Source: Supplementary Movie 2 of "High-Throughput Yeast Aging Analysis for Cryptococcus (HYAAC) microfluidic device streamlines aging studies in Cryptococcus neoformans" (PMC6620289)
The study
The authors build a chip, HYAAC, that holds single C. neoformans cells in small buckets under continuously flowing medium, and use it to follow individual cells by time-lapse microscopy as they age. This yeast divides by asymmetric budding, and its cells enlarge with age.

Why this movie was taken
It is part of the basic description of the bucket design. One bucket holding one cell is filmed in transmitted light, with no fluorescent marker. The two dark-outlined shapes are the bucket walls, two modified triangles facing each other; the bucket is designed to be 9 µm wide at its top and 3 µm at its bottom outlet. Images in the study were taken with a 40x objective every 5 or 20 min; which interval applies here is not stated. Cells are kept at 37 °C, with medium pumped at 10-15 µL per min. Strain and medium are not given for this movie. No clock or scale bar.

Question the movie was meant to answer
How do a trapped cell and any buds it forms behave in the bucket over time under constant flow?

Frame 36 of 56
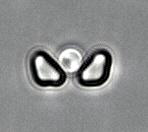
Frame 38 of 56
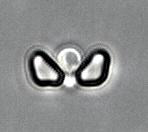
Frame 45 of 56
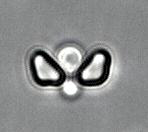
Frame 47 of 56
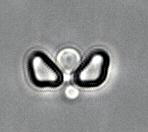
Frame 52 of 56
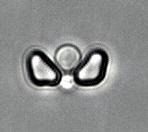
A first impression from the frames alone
Late daughters move away from the mother but stay held in the flow, as if on an unseen tether. Seen: the eighth daughter stands clear of the gap at frame 40 before vanishing. The ninth moves out at frames 45-46, then stays at a nearly constant distance, displaced sideways, through about frame 50. Earlier daughters generally filled the outlet until lost. Inference: a free cell should wash away within one interval, so residual wall, capsular polysaccharide, a stretched neck or adhesion to the device probably holds her. This may be a change in separation mode with replicative age, but slower flow or a higher seat of the mother could do the same.

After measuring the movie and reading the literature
One late yeast daughter lingers below its trap
In one trapped yeast cell, one of nine daughters stayed just below the trap outlet for four images after leaving it, while the mother already showed her next bud; what held her was not tested, and a single event cannot show that ageing changes how daughters separate.

What would decide this cannot be run on these files: there are no flow tracers, capsule stain, height data or other mothers. The cause of the event is therefore untested.

A mother cell of Cryptococcus neoformans sits in a bucket and pushes buds out through the narrow outlet, where flow should carry each away. The first reader noted that daughters eight and nine moved clear of the gap and stayed held, and suggested a tether that might come with age.

After registering frames to the bucket walls, this holds for one daughter of nine. The ninth moves down through frames 43-46, shifts about 1 µm sideways by 47, stays through 50 and is gone in 51. The eighth jumps outward at frame 40 and is gone in the next, so she was never seen to be held. The first daughter also reached nearly as far, in frame 3.

The reader missed that a tenth bud appears in the outlet at frame 47, on the mother's five-to-six-frame rhythm. Eight of nine daughters were lost one to three frames before the next bud; the ninth outstayed its start by four. In the same frame she turns from a bright disc into a dim ring with the walls unchanged, so she, not the focus, probably changed height.

This yeast buds repeatedly from one pole, so a new bud suggests she had separated and then stuck nearby. I put this at about 40%. Two measurements speak against it. The tenth bud hardly advanced in frames 47-49 and moved on at 50, so I withdraw the argument that she resisted a growing bud; the two may have been in contact or linked. And her lower edge drew back upstream by about 1 µm over frames 46-50, although her changing rim blurs that reading. A remaining strand, or weaker flow, are each about 25%. From frame 50 the mother's rim turns dark and the tenth bud stops lengthening, so something else also changed.

An effect of age is not supported: the lead 1, 2, 2, 2, 3, 3, 3, 1, -4 frames is one outlier in one mother. The only other movie shows a rolling cell.

The paper presents this movie as daughters being removed by flow and says capsule makes cells stick; it does not describe this event. Daughters attaching to glass after budding are known, as are old cells with two offspring. I rate it a probable sticking event of low interest. Filming many mothers more often, with beads to report flow, would decide it.

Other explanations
1. A link to the mother or to bud 10 (residual septum, wall or capsule strand), about 25%. For: near-constant distance; bud 10 stalls while she is present and advances as she disappears; a gap of about 2-3 µm at frames 40 and 44-46; a pointed mother pole from about frame 37. Against: no strand resolved; the outlet object occupies the mother's usual bud site.
2. Weaker flow or another late change, about 25%. For: daughter 9 shifts upstream; at frames 50-51 the mother's rim goes from bright to dark with walls unchanged; the outlet bud's lower edge stays at y 86-87 in frames 51-56, where buds 8 and 9 had gone on to 93-95; a 10 px stage drift reverses in frames 34-36, possibly handling. Against: daughters 8 and 9 were both cleared eventually.
3. Higher seat of the larger mother, about 5% alone. Her top edge rises from y 49 to 46, so a bud can extend further; does not explain retention in 47-50.
4. The outlet object at 47-49 is not a bud of the mother, about 5%. It sits higher (upper edge y 72) than buds at onset (74-77) and stalls. Against: it is continuous with the bud seen in 50-56.
Age as the cause would be an addition to these, not a separate option, and is not supported: one outlier of 9 in one mother, no trend.

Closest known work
Nearest: PMC7957021 (opened). C. neoformans time-lapse: successive daughters bud from the same region, some daughters attach to the coverslip after budding, and the pole becomes pointed before a bud forms. Same: surface attachment after budding, same-site rebudding, pointed pole. Differs: no flow trap or age series in the passages read. What is left as new is one daughter in a flow trap outstaying the next bud's onset by four frames.
PMC11050866 (opened): only old cells gave occasional 'trimera'-like forms, with two daughters on one mother or a granddaughter on a daughter. Same: a mother with two offspring near ten generations. Differs: fixed, stained cells, attributed to G2 delay.
PMC11657196 (opened): S. cerevisiae chip; mother-daughter aggregates as a known cause of clogging. Differs: other species, no such event.
PMC7824483 (not opened): review of replicative ageing in pathogenic fungi.

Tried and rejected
Objective focus drift: rejected, wall profiles in frames 39-56 coincide. Repeated or spliced frames: none found. Gradual age trend in loss timing: not found, 1, 2, 2, 2, 3, 3, 3, 1, -4. Claim that daughter 9 stays put while bud 10 lengthens: withdrawn after measuring bud edges, since bud 10 hardly moved in 47-49. Outlet object as a bud of daughter 9: unlikely, it stays with the mother after she has gone. Mother rotation as a flow gauge: too variable. One script failed and was rerun.

